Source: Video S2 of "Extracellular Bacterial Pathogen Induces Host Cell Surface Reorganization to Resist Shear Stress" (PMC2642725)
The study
The authors grow meningococci on human cells, as aggregates called microcolonies, expose them to controlled liquid flow in a laminar flow chamber, and test which host and bacterial factors matter for how the microcolonies behave under that force.

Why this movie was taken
It is the drug-treatment case, to be compared with a similar movie on untreated cells. Wild-type bacteria expressing GFP (bright on black) grow on a monolayer of human endothelial cells (HUVEC) treated with 6 mM methyl-ß-cyclodextrin (MßCD), which depletes plasma membrane cholesterol. The host cells are not labelled. Single panel, fluorescence time-lapse. The label '10 dynes/cm2' and the arrow mark the raised flow; in the companion movie's caption the arrow gives its time and direction. That companion has a low-flow wash (0.04 dynes/cm2) before the increase, lasts 1 min of real time and is sped up 20 times; this is probably the same here but is not stated. No scale bar or clock is visible.

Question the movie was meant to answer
What, if anything, happens to a microcolony on MßCD-treated cells when the flow is increased?

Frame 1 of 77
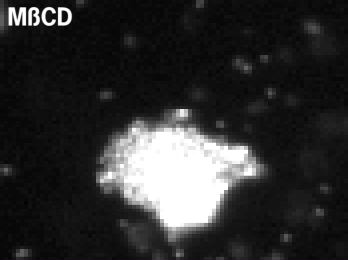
A meningococcal microcolony sits on the endothelial monolayer, still cohesive and apparently before the force test, since neither the flow label nor the arrow is shown yet. Its GFP signal saturates over the core, where bacteria are probably piled several layers deep, and breaks into grainy, dimmer signal at the ragged margin, where the aggregate thins towards one or a few layers. Scattered small spots nearby are probably single bacteria, diplococci or tiny clusters; the blurred ones lie out of focus, on uneven cell surfaces or in the medium.

From other work, type IV pili hold such aggregates together and attach them to the host cell. Beneath a microcolony, the endothelial cell normally gathers membrane proteins, ezrin and cortical actin, and raises thin membrane protrusions that reach between the bacteria. Two sets of bonds therefore matter under drag: bacterium to bacterium, and bacterium to host membrane.

MßCD removes plasma membrane cholesterol, which probably disturbs this membrane reorganization while leaving the bacteria's pili largely intact. Raising the flow will test whether the remaining bonds hold. The unlabelled host cell is invisible, so protrusions cannot be judged here; this frame shows only that cholesterol depletion has not prevented a large aggregate from being present.

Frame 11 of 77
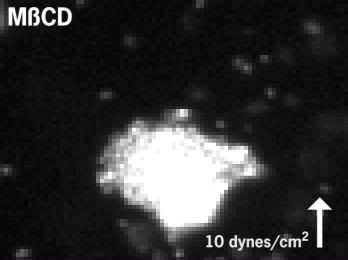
The microcolony cannot yet tell us anything about its response: the 10 dynes/cm² label and arrow have appeared, but they are drawn over the same image as before, so outline, side lobes, grain and surrounding spots are necessarily unchanged. This is a pause in the movie, not evidence that the bacteria are resisting raised flow. The two spots lost near the arrow and lettering are covered by them, not detached.

The arrow sets the direction of load, with the thick, saturated end upstream and the grainier margin downstream. If the wash was at 0.04 dynes/cm² as in the companion movie, shear rises about 250-fold. A piled-up aggregate catches more drag than a lone diplococcus and also feels a tipping force, which probably puts its upstream bonds to the host membrane under the most tension.

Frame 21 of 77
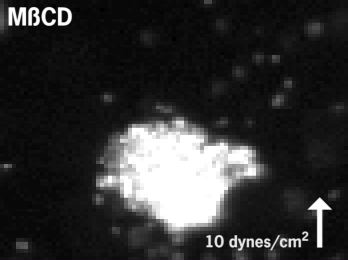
The microcolony stays anchored while its edges rearrange, in a way that does not yet look like a response to strong flow. Its thick upstream end has hardly moved, whereas the downstream margin is reshaped: the small outlying knot of bacteria no longer protrudes, a notch opens between the main mass and one side lobe, and signal strengthens in the formerly grainy flank. Bacteria there have probably shifted as pilus contacts break and re-form, although a small focus change could also brighten the flank.

A faint cluster now lies just downstream; it may have come from the margin, but its origin is not visible. Many isolated bacteria remain around the colony, and those that moved went in mixed directions, with no common downstream sweep. At a shear of 10 dynes/cm² weakly held or suspended bacteria should be carried off along the arrow, so the raised load has probably not reached the colony despite the label. Nothing can therefore be concluded yet about how well the cholesterol-depleted cell holds it.

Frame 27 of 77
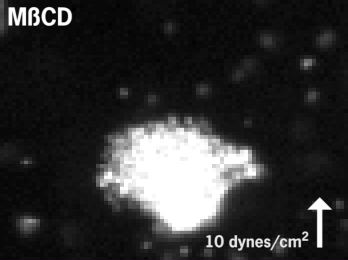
The microcolony keeps its place and its size on the cholesterol-depleted cell while its surface goes on rearranging. The body has not slid or tipped downstream, the side lobe is still joined to it, and the thick upstream end has only become slightly more tapered. The notch beside the lobe has filled in again, so bacteria there probably exchange pilus contacts without any clear net loss. The faint downstream cluster is no longer distinguishable; it could have rejoined the margin, moved off or left focus.

Nearby small spots also change position, several sideways to the flow or even against it, and without a common downstream drift. Bacteria carried freely by strong flow should be swept away quickly, so these are probably surface-bound cells crawling by pilus retraction, or loose cells jostling in slow medium; individual identities are uncertain. Their number and mixed movements again suggest that the labelled load is not yet acting, so the colony's steadiness here says little about the strength of its bonds to the host.

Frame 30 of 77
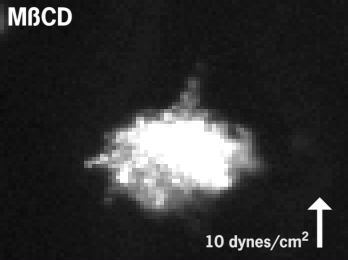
The microcolony is now yielding to the flow: it deforms downstream but has not come off the cholesterol-depleted cell. Its thick upstream end has gone, cutting the colony back by about a quarter of its length there, and beside the cleared place part of the flank is left dimmer and grainy, where upper layers have probably been dragged away from a thinner layer of bacteria. From the opposite margin a tapering streamer trails along the arrow, presumably bacteria still tethered by type IV pili. Pilus contacts between bacteria are therefore stretching or breaking, and host bonds under the upstream end have probably failed, unless that end merely overhung the cell.

Nearly all the small surrounding spots have vanished at the same time, and a faint haze has risen across the field, perhaps from bacteria streaming past out of focus. Weakly attached or suspended bacteria were probably swept away, although a focus shift could hide some; it would not readily produce the aligned streamer. Loss of lone bacteria, the clearing upstream and the streamer all appear together, so the effective rise in shear probably arrived only now.

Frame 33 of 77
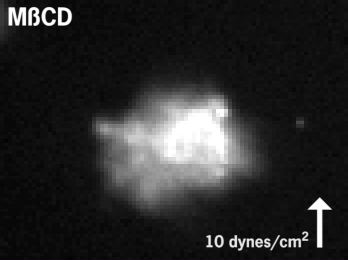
The microcolony is coming apart under the load, though much of it still clings to the cholesterol-depleted cell. The saturated core has shrunk to a smaller mass on the downstream side, while most of the upstream half and one flank have faded to diffuse GFP signal. Bacteria have probably been stripped from the upper layers, with those left behind forming a thinner layer. The downstream streamer has also gone, presumably broken off, although its departure is not seen.

The pointed lobe on one flank has swung downstream, while the most upstream margin has barely moved. The aggregate is therefore shearing unevenly: some bonds to the host membrane have probably failed, while others still anchor it. The blurred outline shows that part of the colony is now out of focus, either because it has lifted from the surface or because the focal plane shifted. Defocus alone would also dim the core, so the amount lost is uncertain, but it would not readily displace one lobe along the flow.

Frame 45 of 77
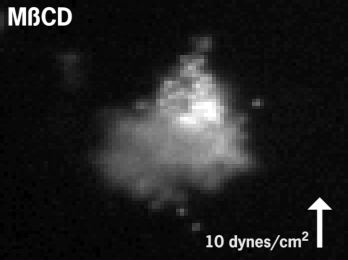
The microcolony keeps being peeled from its upper layers, while a basal layer of bacteria stays on the cholesterol-depleted cell. The saturated core has shrunk to a small patch and moved downstream, and GFP signal over the broad upstream part has fallen by about 40%; it was already dim when its individual grains came into sharp focus. The thinning is therefore real, which settles the doubt in my last note; the blur there was probably a focal shift more than lifting of the colony.

Bacteria at the downstream edge have been drawn into a grainy wedge tipped by small clusters. The flank lobe went on travelling downstream and inwards, as a flap that became blunter, before it stopped being distinct; its bacteria probably folded into the wedge, though some may have been shed. Single spots just upstream hold still, so some bacteria individually resist this shear. Bonds between bacteria thus seem to fail before many basal bonds to the host. Host protrusions normally reach between bacteria; if MßCD weakens them, upper layers would probably depend on pili alone. A faint, defocused clump downstream may be shed material, but its origin is unseen.

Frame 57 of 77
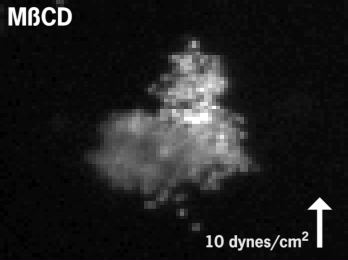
The microcolony is now losing bacteria more slowly: its remaining thick core spreads and thins, while the basal layer stays anchored to the cholesterol-depleted cell. The upstream margin and its two lone spots have held position throughout, so the host bonds there still resist the drag. The saturated core has shrunk to a narrow bar, and the signal stays graded after refocusing, so real thinning is likely.

Downstream of the bar, the wedge has become a broader, looser grainy mass, with a waist separating it from the base. Its grains rearrange without lengthening it further, so these bacteria are probably held by pilus contacts that slip and re-form, perhaps with some new attachment to the host cell.

A lone bacterium beside the flank has disappeared. The downstream clump sharpened and stayed put for a while before vanishing, so it was probably temporarily attached rather than drifting freely, as my last note allowed. A faint spot farther downstream may be part of it.

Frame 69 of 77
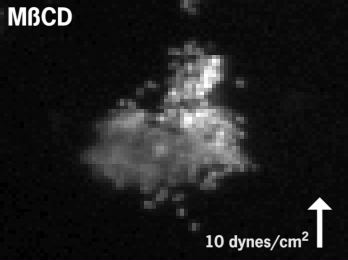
The microcolony is shedding bacteria in pieces: clumps from its remaining thick core creep downstream into the wedge, and the wedge breaks up at its tip. The saturated bar has split, leaving one part on the base while a second dense clump advances along one side of the wedge, probably dragged as its pilus contacts slip and re-form. The wedge first drew out into a point, then lost it. A cluster now lies farther downstream in line with the lost tip and is probably that piece, though the break itself is not seen. My last note's slower loss was therefore only a lull, and the wedge could still lengthen.

The wedge's neck has narrowed and opened gaps, so contacts there are probably failing. One small spot held its place as the wedge drew away from it, probably a bacterium bound to the host; other spots now dot both flanks, left behind or newly attached. The basal layer and upstream spots have hardly moved, which again suggests that cohesion between bacteria yields before many host bonds on this cholesterol-depleted cell.

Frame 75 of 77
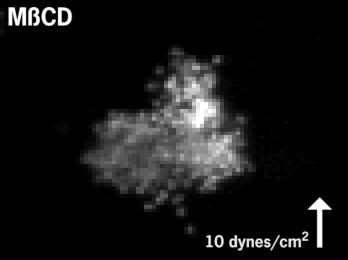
The microcolony now mainly reshuffles bacteria within its downstream wedge, while the basal layer still holds to the cholesterol-depleted cell. The dense clump that had advanced along the wedge first broadened and is no longer distinct there, leaving a looser, speckled mass with small spots at its tip. The detached cluster farther downstream and a lone flank spot have gone, probably swept away, but the colony itself shows little or no further net loss of GFP signal.

A compact saturated clump now sits at the wedge's neck. It is probably either the piece left on the base, pulled forward, or the earlier clump drawn back against the flow by pilus retraction; its bacteria cannot be followed individually. The neck has thickened rather than broken, so my reading that it was failing was too strong: pilus contacts there probably re-form as well as break.

The base resolves into fine grains, consistent with a thin layer, although the last image is shown with a darker black level that exaggerates the grain and makes its brightness hard to compare. The upstream spots persist with only slight shifts. Raised flow has therefore dismantled the upper layers piecemeal without detaching the whole colony; comparison with untreated cells is needed before linking this to cholesterol loss.

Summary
Type IV pili link meningococci to one another and to the endothelial membrane. From other work, host protrusions become embedded among the bacteria and the pilus meshwork and help the colony resist flow (PMC6202395); cholesterol depletion probably weakens that host contribution. There is no clock, so times are frame numbers. Each image is held for three frames, and the first for twenty; if the companion's 1 min applies, successive images are about 3 s apart.

At frame 1 a thick, cohesive microcolony sits on the MßCD-treated cell. The label appears at frame 11 over that same held image, and through frame 27 the colony only reshuffles its edges among many lone bacteria, so the effective rise in shear probably came between frames 27 and 30. By frame 30 the thick upstream end is cleared, a streamer trails downstream and nearly all the lone bacteria have gone. The saturated core shrinks and moves downstream by frame 33. By frame 45 most of the thinning is done. From frame 45 to 75 clumps creep into a downstream wedge that spreads, sheds pieces and re-forms, while a dim, grainy basal layer persists almost unchanged.

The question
When flow is raised, the microcolony on the cholesterol-depleted cell is rapidly stripped of its upper layers, but does not detach as a unit. Colony GFP signal falls by at least 45% between frames 27 and 72, mostly before frame 45. This is a lower limit, because saturation hides part of the starting signal. In-focus grains in frames 42 and 51 to 72 make real loss more likely than defocus.

The companion on untreated cells answers differently. Under the same labelled flow its wild-type colony keeps its outline, its side cluster and its signal, and its footprint grows by about 14% (frames 24 to 72), although its core is saturated too. The difference supports a role for host membrane cholesterol in holding the colony together, but each movie follows one colony, their starting shape and thickness differ, and the host is unlabelled. That lost protrusions are the cause is plausible, not shown here.

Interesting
1. The basal layer resists shear that removes nearly all lone bacteria (frames 30 to 75). Host contacts beneath a colony may be stronger, or neighbours may share load and shelter one another. I am confident of the persistence, though focus could hide some lone cells, and unsure of the cause. Test: compare detachment of single bacteria and thin colonies while imaging ezrin and membrane.

2. A *pilV* colony, in the third movie, also loses about half its signal, but its footprint shrinks by over a third and opens gaps, whereas the MßCD footprint shrinks little because the base stays and the wedge adds area. *pilV* mutants aggregate and adhere but fail to reshape the host membrane, perhaps because they carry fewer pili (PMC4195755). MßCD may thus spare anchorage more than cohesion. Low confidence, from one colony each. Test: many size-matched colonies, scoring height and footprint separately.

3. The thick upstream end is cleared at once (frames 27 to 30), while thinner regions keep their footprint. It may have overhung the cell, been poorly anchored, or borne most drag; the spots left just upstream are probably its remnants. Fairly sure of the clearance. Test: confocal stacks before and during flow, then reversed flow.

4. The wedge occupies surface outside the original footprint and repeatedly extends and draws back (frames 45 to 75). Pilus contacts may slip and re-form, letting bacteria colonise downstream, or the wedge may merely be tethered above the host. Low confidence. Test: track single bacteria, compare a retraction-deficient *pilT* mutant, and check host contact in three dimensions.

